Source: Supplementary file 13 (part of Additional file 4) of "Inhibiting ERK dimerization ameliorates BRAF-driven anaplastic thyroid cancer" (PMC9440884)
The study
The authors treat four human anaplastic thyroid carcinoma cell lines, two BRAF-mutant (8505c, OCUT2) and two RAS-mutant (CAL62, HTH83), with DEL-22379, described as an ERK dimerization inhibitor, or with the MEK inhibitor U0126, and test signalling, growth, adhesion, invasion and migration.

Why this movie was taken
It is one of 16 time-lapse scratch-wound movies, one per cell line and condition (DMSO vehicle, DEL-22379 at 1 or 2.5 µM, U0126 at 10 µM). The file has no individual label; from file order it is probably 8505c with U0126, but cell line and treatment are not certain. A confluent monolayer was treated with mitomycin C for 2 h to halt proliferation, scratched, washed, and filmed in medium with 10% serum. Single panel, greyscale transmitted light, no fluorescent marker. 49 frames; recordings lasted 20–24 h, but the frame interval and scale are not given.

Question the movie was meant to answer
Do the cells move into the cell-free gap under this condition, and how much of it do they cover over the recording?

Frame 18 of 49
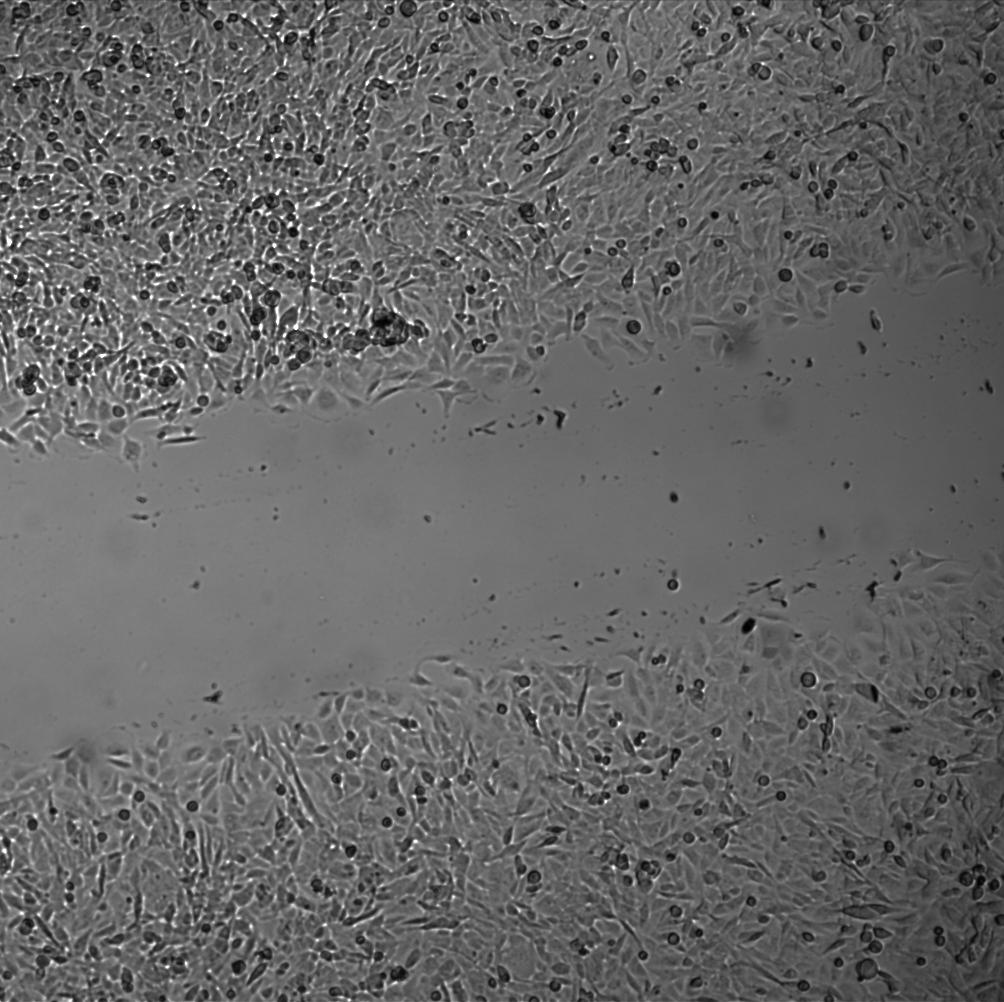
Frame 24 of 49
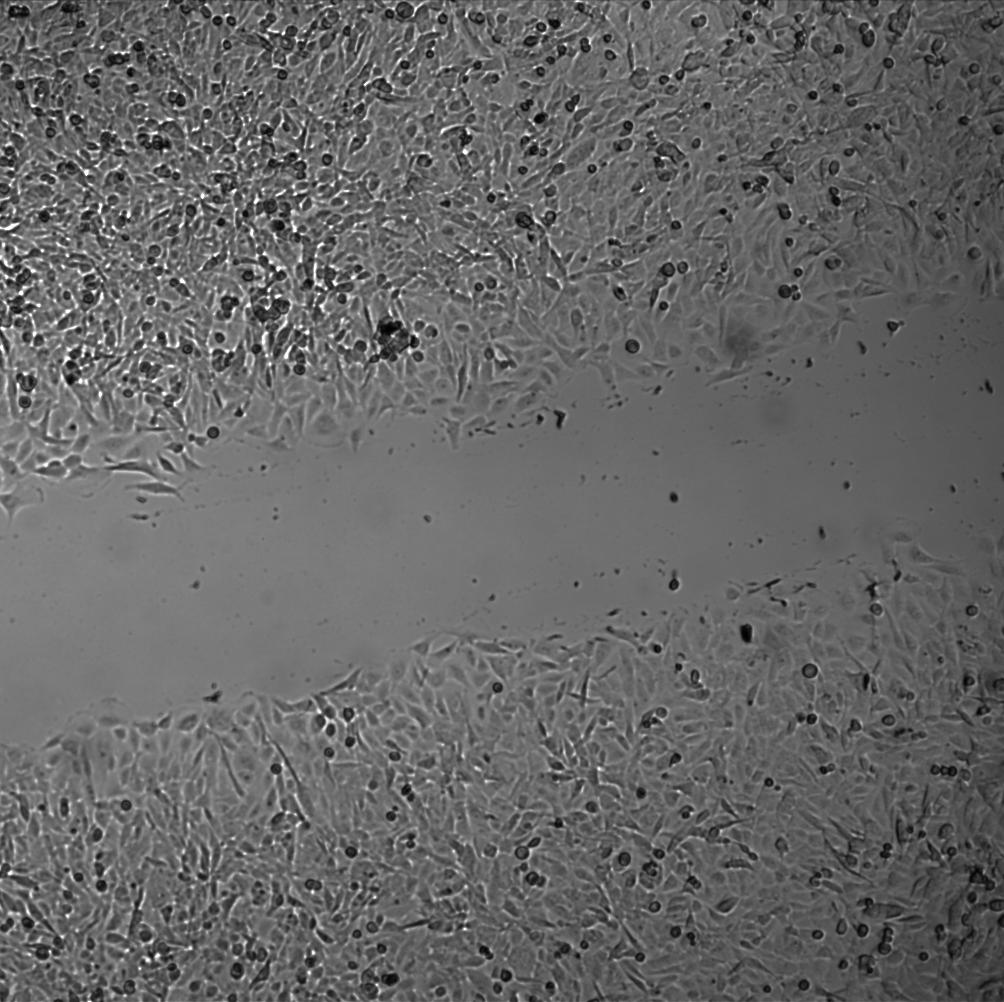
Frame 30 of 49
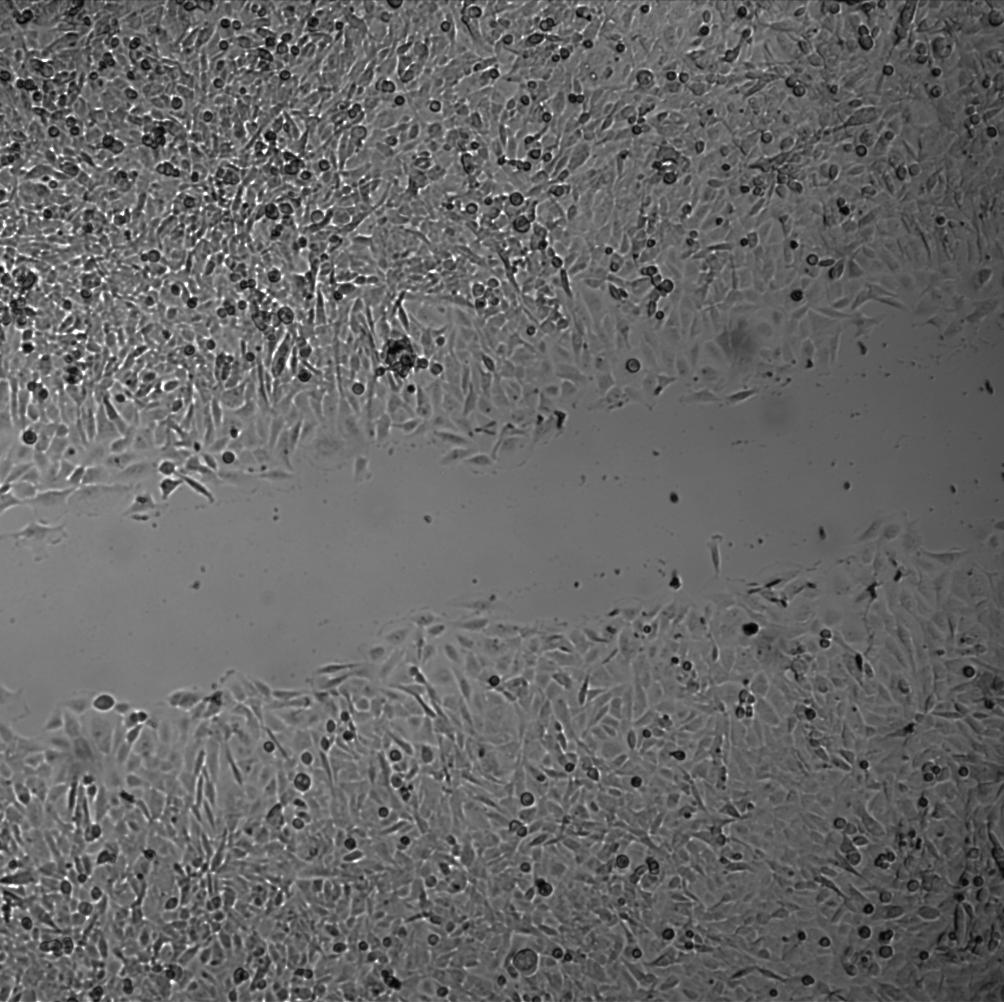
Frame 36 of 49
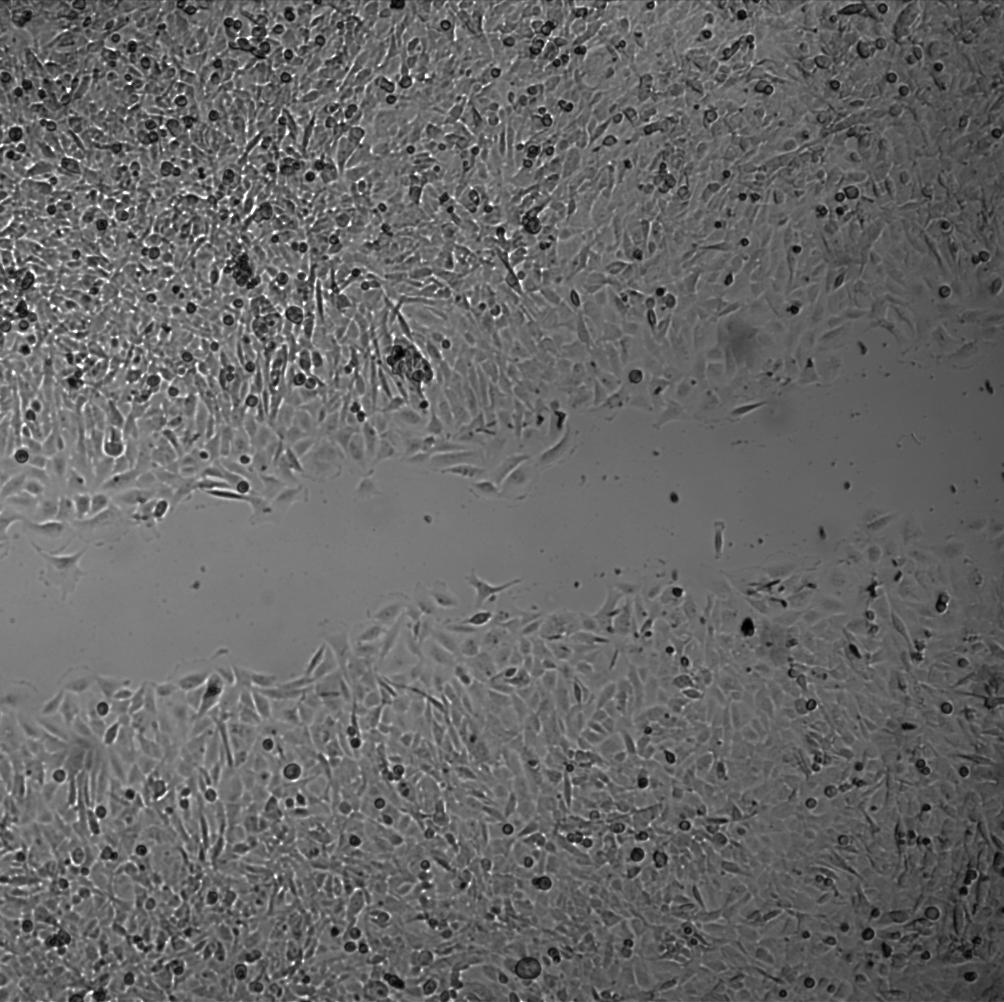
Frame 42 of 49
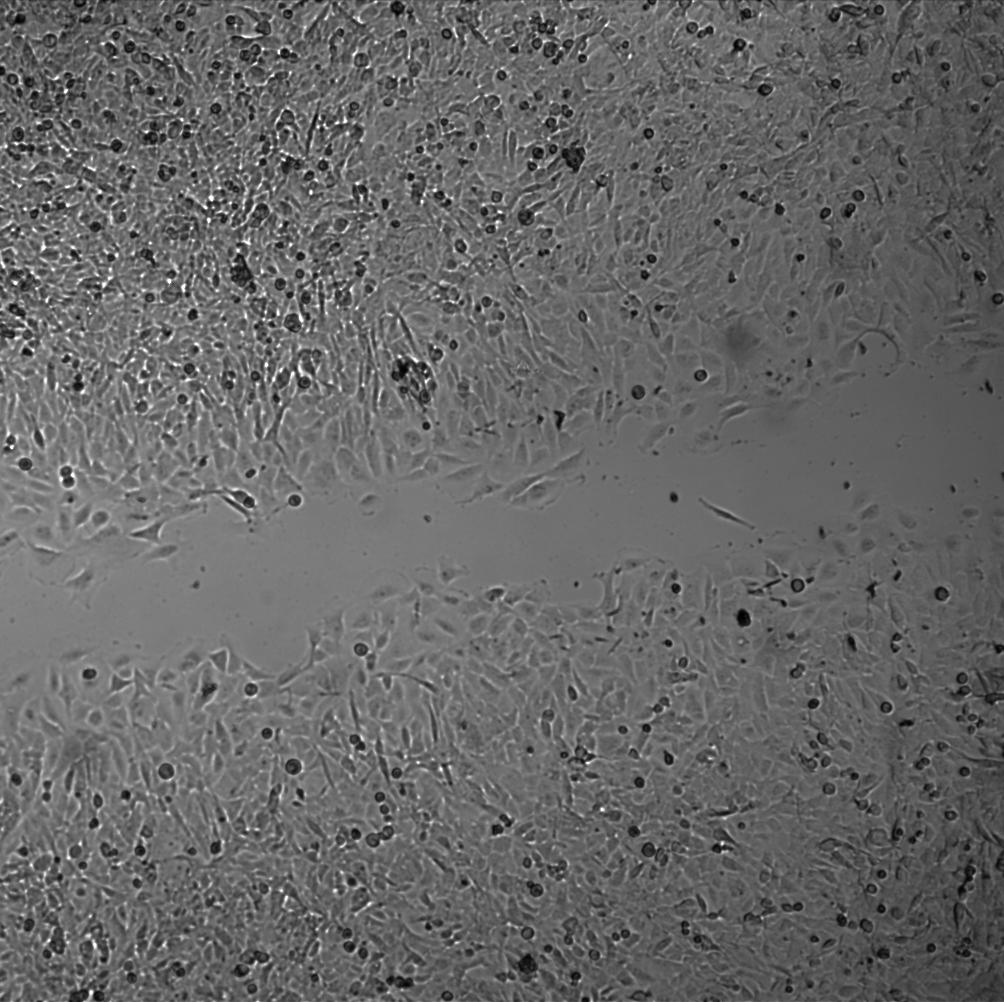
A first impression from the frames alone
Unspread round cells act as natural tracers and show a front-to-back velocity gradient, so the upper sheet is probably stretching. Several dark round bodies can apparently be followed through most frames without flattening or dividing. The border one drifts very smoothly toward the gap from about frame 18. The second moves at perhaps half that rate and the deeper one far less. Ordinary crawling cells are rarely this smooth, so these are probably passengers on the sheet. Faster motion at the front than behind means the sheet is being extended toward the gap, which fits the flat border cells and the long aligned cells behind. This would turn the notes' guess about pull reaching backwards into a strain that can be measured without any label. A pulled sheet and a sheet relaxing from high density would both give this gradient.

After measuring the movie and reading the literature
Wound sheet stretches near its moving edge
As thyroid cancer cells close a scratch, cells near the edge move faster than those behind, so the edge zone lengthens on both sides of the wound in this and three sister movies; round cells follow this flow only loosely, and not deep in the sheet.

After a scratch, cells at the edge have free space ahead while those behind are crowded. The first reader proposed that round unspread cells riding on the sheet show it being stretched. Three tests of that idea cannot be made from transmitted light: whether the bodies sit on top, whether the front pulls or crowding pushes, and whether single cells lengthen. I tested the bodies and the sheet's motion separately.

The named bodies give the reader's ratios (4.33, 2.47 and 0.77 px/frame), but do not prove a depth gradient. The first two lie at nearly equal depth and differ because the left side advances faster. The first is lost after about frame 42.

The gradient itself is real. In all 8 strips of this movie, cells 40-80 px behind the border move faster than those at 160-200 px, as in 24 of 24 strips of MOESM10, 11 and 12. Image velocimetry was checked on a synthetic graded shift. Rows starting 40 and 160 px deep separate by 41-46% of their spacing, deeper rows by 4-8%. So the edge zone extends, in both sheets and in four movies that are probably one cell line. Two further movies were unreadable.

Are round bodies passengers? On average, near the border, yes: among 36 within 200 px, speed follows the surrounding sheet (r 0.86; 0.69 after removing depth). Individually, only loosely: 21 of 36 match within 0.5 px/frame, against 17 by chance pairing at like depth (p 0.05), and all 66 wobble more than the patch around them. Beyond 200 px in the upper sheet there is no correlation (0.01, n 11), and 3 of 11 move where the sheet barely does. Only 4 upper bodies lie within 120 px. The reader's 'smooth passengers' are thus an overstatement, and round bodies are a poorer measure than the texture of flat cells.

Motion spreads back as the front advances (decay length 52 to 135 px). Pull and relief of crowding both predict this. Texture coarsens behind the upper border but hardly in the lower sheet, so stretching of single cells remains untested.

The paper reports only wound area; Additional files 3 and 5 are blots. The nearest work, on scratch-wounded tumour cells and non-dividing MDCK sheets, already describes strain rate or a velocity gradient behind the front. What is left is a further example in thyroid cancer cells. A longer backward reach in the likely vehicle movie is a weak lead from single movies.

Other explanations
1. Relaxation of crowding (push): also begins at a free edge and spreads back with depth and time. For: starting sheet is crowded; growing decay length. Against: nothing measured excludes it. 0.4-0.5.
2. Cells crawl singly, faster where there is room, with little coupling. For: border outruns the cells behind it (4.9 against 2.9 px/frame, frames 17-25); border cells partly scatter. Against: texture remains matchable (median 0.78) and bodies follow local residual flow near the border. 0.2.
3. Round bodies are loosely attached or crawl by themselves. For: 66 of 66 wobble more than the patch; only 21 of 36 near-border bodies match within 0.5 px/frame; no correlation deep in the upper sheet. Against: partial r 0.69 near the border. As a partial account 0.6, as the whole account 0.1.
4. Neighbour exchange or settling of piled cells rather than cell stretching: consistent with the same velocity gradient, not excluded, 0.4.
5. Drift, focus or PIV bias: against, checks. Below 0.03.

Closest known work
Nearest: PMC4109844 (opened), scratch wounds of tumour (DA3) and epithelial cells. Same: label-free strain rate as spatial derivative of speed, read as cell stretching, moving back from the wound edge. Differs: its stretching waves are induced by HGF/SF.
PMC5990758 (opened): MDCK after mitomycin C. Same: speed falls with distance from the front, density lower near it, velocity gradient equated with total strain rate, backward waves. Differs: canine kidney cells on strips.
PMC10720445 (opened): 8505C scratch wounds, leader-follower organization and closure; the passages read show no velocity field.
PMC7591531 and PMC8548211: search abstracts only.
Left as new: the same gradient in anaplastic thyroid cancer movies, probably under ERK-pathway drugs, and a test of round bodies as tracers, which they only partly pass.

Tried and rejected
Drift and splice. Leakage of round-body signal into PIV: bodies masked, surrounding speed still falls with depth (Spearman -0.95 upper, -0.88 lower). Drug effect on decay length at equal time (141 against 84-94 px) shrinks when matched for front advance. PIV in MOESM14 and 17: strain only 0.01-0.11 at 40-160 px, but match 0.40 and near-border speed far below the visible front, so not counted as absence. Dark clump and a frame-30 body: tracks too poor. A wobble count printed in a check compared wrong columns and is replaced by a check.

